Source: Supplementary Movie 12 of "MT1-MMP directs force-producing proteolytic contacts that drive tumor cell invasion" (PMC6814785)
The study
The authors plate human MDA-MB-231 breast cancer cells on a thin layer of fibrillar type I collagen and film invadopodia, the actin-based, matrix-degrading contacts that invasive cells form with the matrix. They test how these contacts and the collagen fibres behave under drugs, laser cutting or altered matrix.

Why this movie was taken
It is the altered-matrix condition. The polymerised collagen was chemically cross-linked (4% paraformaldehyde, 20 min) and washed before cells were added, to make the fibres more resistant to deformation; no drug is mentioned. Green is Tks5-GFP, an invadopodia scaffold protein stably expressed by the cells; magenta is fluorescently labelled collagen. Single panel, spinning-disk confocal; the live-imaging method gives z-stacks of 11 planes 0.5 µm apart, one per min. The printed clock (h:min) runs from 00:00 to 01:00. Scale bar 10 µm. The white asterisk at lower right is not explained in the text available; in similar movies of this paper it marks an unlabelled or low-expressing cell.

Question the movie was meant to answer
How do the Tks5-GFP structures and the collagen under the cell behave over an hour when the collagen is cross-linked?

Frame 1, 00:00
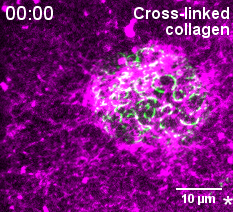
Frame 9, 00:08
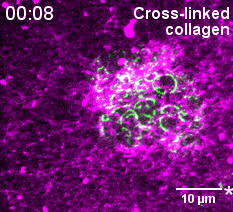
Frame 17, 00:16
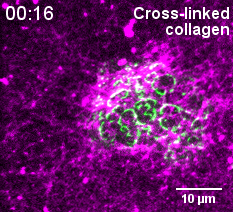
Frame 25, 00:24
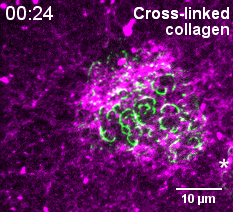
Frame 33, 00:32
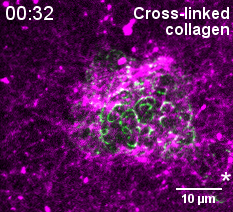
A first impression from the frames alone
The cell footprint passes over invadopodia that stay fixed in the matrix. Seen: the footprint centre shifts by about 9 µm over the hour (estimate from the notes) and the central ring goes from mid-footprint to close to the retreating margin, while its surviving walls hardly move. Known: invadopodia are linked to matrix through adhesion receptors and to collagen through MT1-MMP. Inference: on fibres that cannot be pushed aside, large contacts may act as fixed anchors while the cell body translocates, so invasion-type contacts would also serve as traction or path-marking sites.

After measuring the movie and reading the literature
Invadopodia hold position while one cell moves over
In one breast cancer cell on chemically stiffened collagen, the contact area shifted by almost 10 micrometres in an hour while six followed ring-shaped or curved invasive contacts each stayed within half a micrometre of where they were; why they stay is not tested.

What cannot be decided comes first. Whether the rings are physically attached, bear load or need cross-linked collagen to stay still is untested: there is one cross-linked cell, no adhesion marker, no nuclear label and no ablation. No other opened movie (0 of 5) shows a comparable moving cell.

Invadopodia are contacts that a cancer cell builds on collagen fibres. If the fibre holds them they should stay put when the cell moves; if the cell body carries them they should travel with it. This cell travels, so the two can be told apart.

The observation holds in this cell. After correcting a drift of about 0.2 µm or less, the Tks5 footprint moves 9.7 µm in an hour at every threshold tried. The front advances about 9 µm and the rear 10.4 µm, with some shrinkage. Six of six tracked rings or arcs move 0.18-0.46 µm. In 14 of 14 frame pairs the Tks5 pattern matches within 2 px of zero shift and not at the cell's shift; a synthetic carried pattern was detected correctly. Against a simple picture, the match falls to r 0.25 over the hour, rings remodel, and the edge nears the central ring but never crosses it.

Attachment to nearly still fibres is my inference, about 80% for this cell. It is not special to large rings, nor shown to depend on cross-linking: the GM6001 cell's pattern is equally fixed. Traction is not shown. Collagen under the cell moves a few tenths of a micrometre with the cell, though a patch ahead moves 0.27 µm against it, and stiff fibres could hide strain. Path-marking is not shown either: Tks5 disappears from vacated ground and no cleared hole is seen, although collagen brightness there falls relative to the retained zone. Of the persistent signal in the vacated zone, 63% is lost at least 5 min before the edge arrives, against 18% expected. This resembles ordinary rear disassembly; loss of focus is not excluded.

The source paper shows this cell: contours shift in Fig. 8c and walls are vertical in Fig. 8d, but the text found discusses only reduced expansion. Supplementary Fig. 7g-h was read only as a legend. The nearest paper opened reports melanoma invadopodia on gelatin moving toward the border of an advancing cell and disassembling. What remains new is a matrix-frame measurement of ring invadopodia on cross-linked fibres in one cell. Stationary adhesions under a moving cell are established behaviour, so interest is modest.

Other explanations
(1) Rings are load-bearing traction anchors. For: position is held; outside collagen shows slight counter-motion (-0.09 µm, sd 0.23), and the lower-left patch ahead of the cell shifted about 1.2 px (0.27 µm) rightwards, against the motion, so some inward pull by the cell is possible. Against: collagen under the cell moves slightly with the cell (+0.24 retained, +0.31 rear, +0.46 front); the upper-right bundle behind moves 1.2 µm inward, a rear drag with no link to rings shown; most signal is lost before the rear arrives. Stiff collagen could hide strain. About 10%. (2) Rings mark the path. Against: Tks5-GFP in vacated ground falls from 53 to 1.0 grey levels (background 0.26). Vacated collagen relative to far field falls from 1.99 to 1.49 while the retained zone stays at 2.08-2.16, so some collagen loss or relaxation there is possible, although early saturation limits this and no cleared hole is visible. About 5%. (3) Drift or cropping: excluded. (4) Asymmetric spreading and retraction with the nucleus left behind: both margins move, but the nucleus is unlabelled. About 15%. (5) New contacts at the same sites: step correlations of at least 0.70 every 2 min argue against wholesale replacement; molecular turnover unknown. About 5%. Estimates are not exclusive.

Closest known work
Nearest, opened in passages: PMC10006204. Melanoma cells on gelatin; 'actively sliding' invadopodia translocate toward the peripheral cell border as the cell migrates forward and end in complete disassembly. Same: contacts approach the edge of an advancing cell and are lost. Differs: gelatin, cortactin, 15 min frames, described as sliding. What is left as new: a matrix-frame measurement, in one cell, that ring invadopodia on cross-linked fibrillar collagen stay still. Its figure and video were not viewed, so whether its invadopodia moved relative to the gelatin is unknown. PMC6814785 (source, opened): same cell, not remarked on in passages found. PMC8130409 (opened, passages): review of invadosomes as force-producing contacts in adhesion and migration. PMC10709148 (opened, passages): fibril-associated invadosomes bend and push fibrils. PMC4377574 (abstract only): melanoma invadopodia cores contact integrin adhesions. PMC4227649 (abstract only): only slower tumour cells show invadopodia-like protrusions in vivo.

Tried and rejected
Automatic footprints in the control movies: contaminated by haze, neighbours, ring holes or my search box; used only as rough values. Blurred-margin lead of 18 min: replaced by the tight-margin 7 min with a retained-zone control. Counter-motion of collagen under the cell as a sign of traction: not found. Tks5 left on vacated ground: not found. Anchoring special to large contacts: not supported, small puncta also peak at zero shift. Cross-linking as the cause of fixedness: not supported, the GM6001 cell is equally fixed.

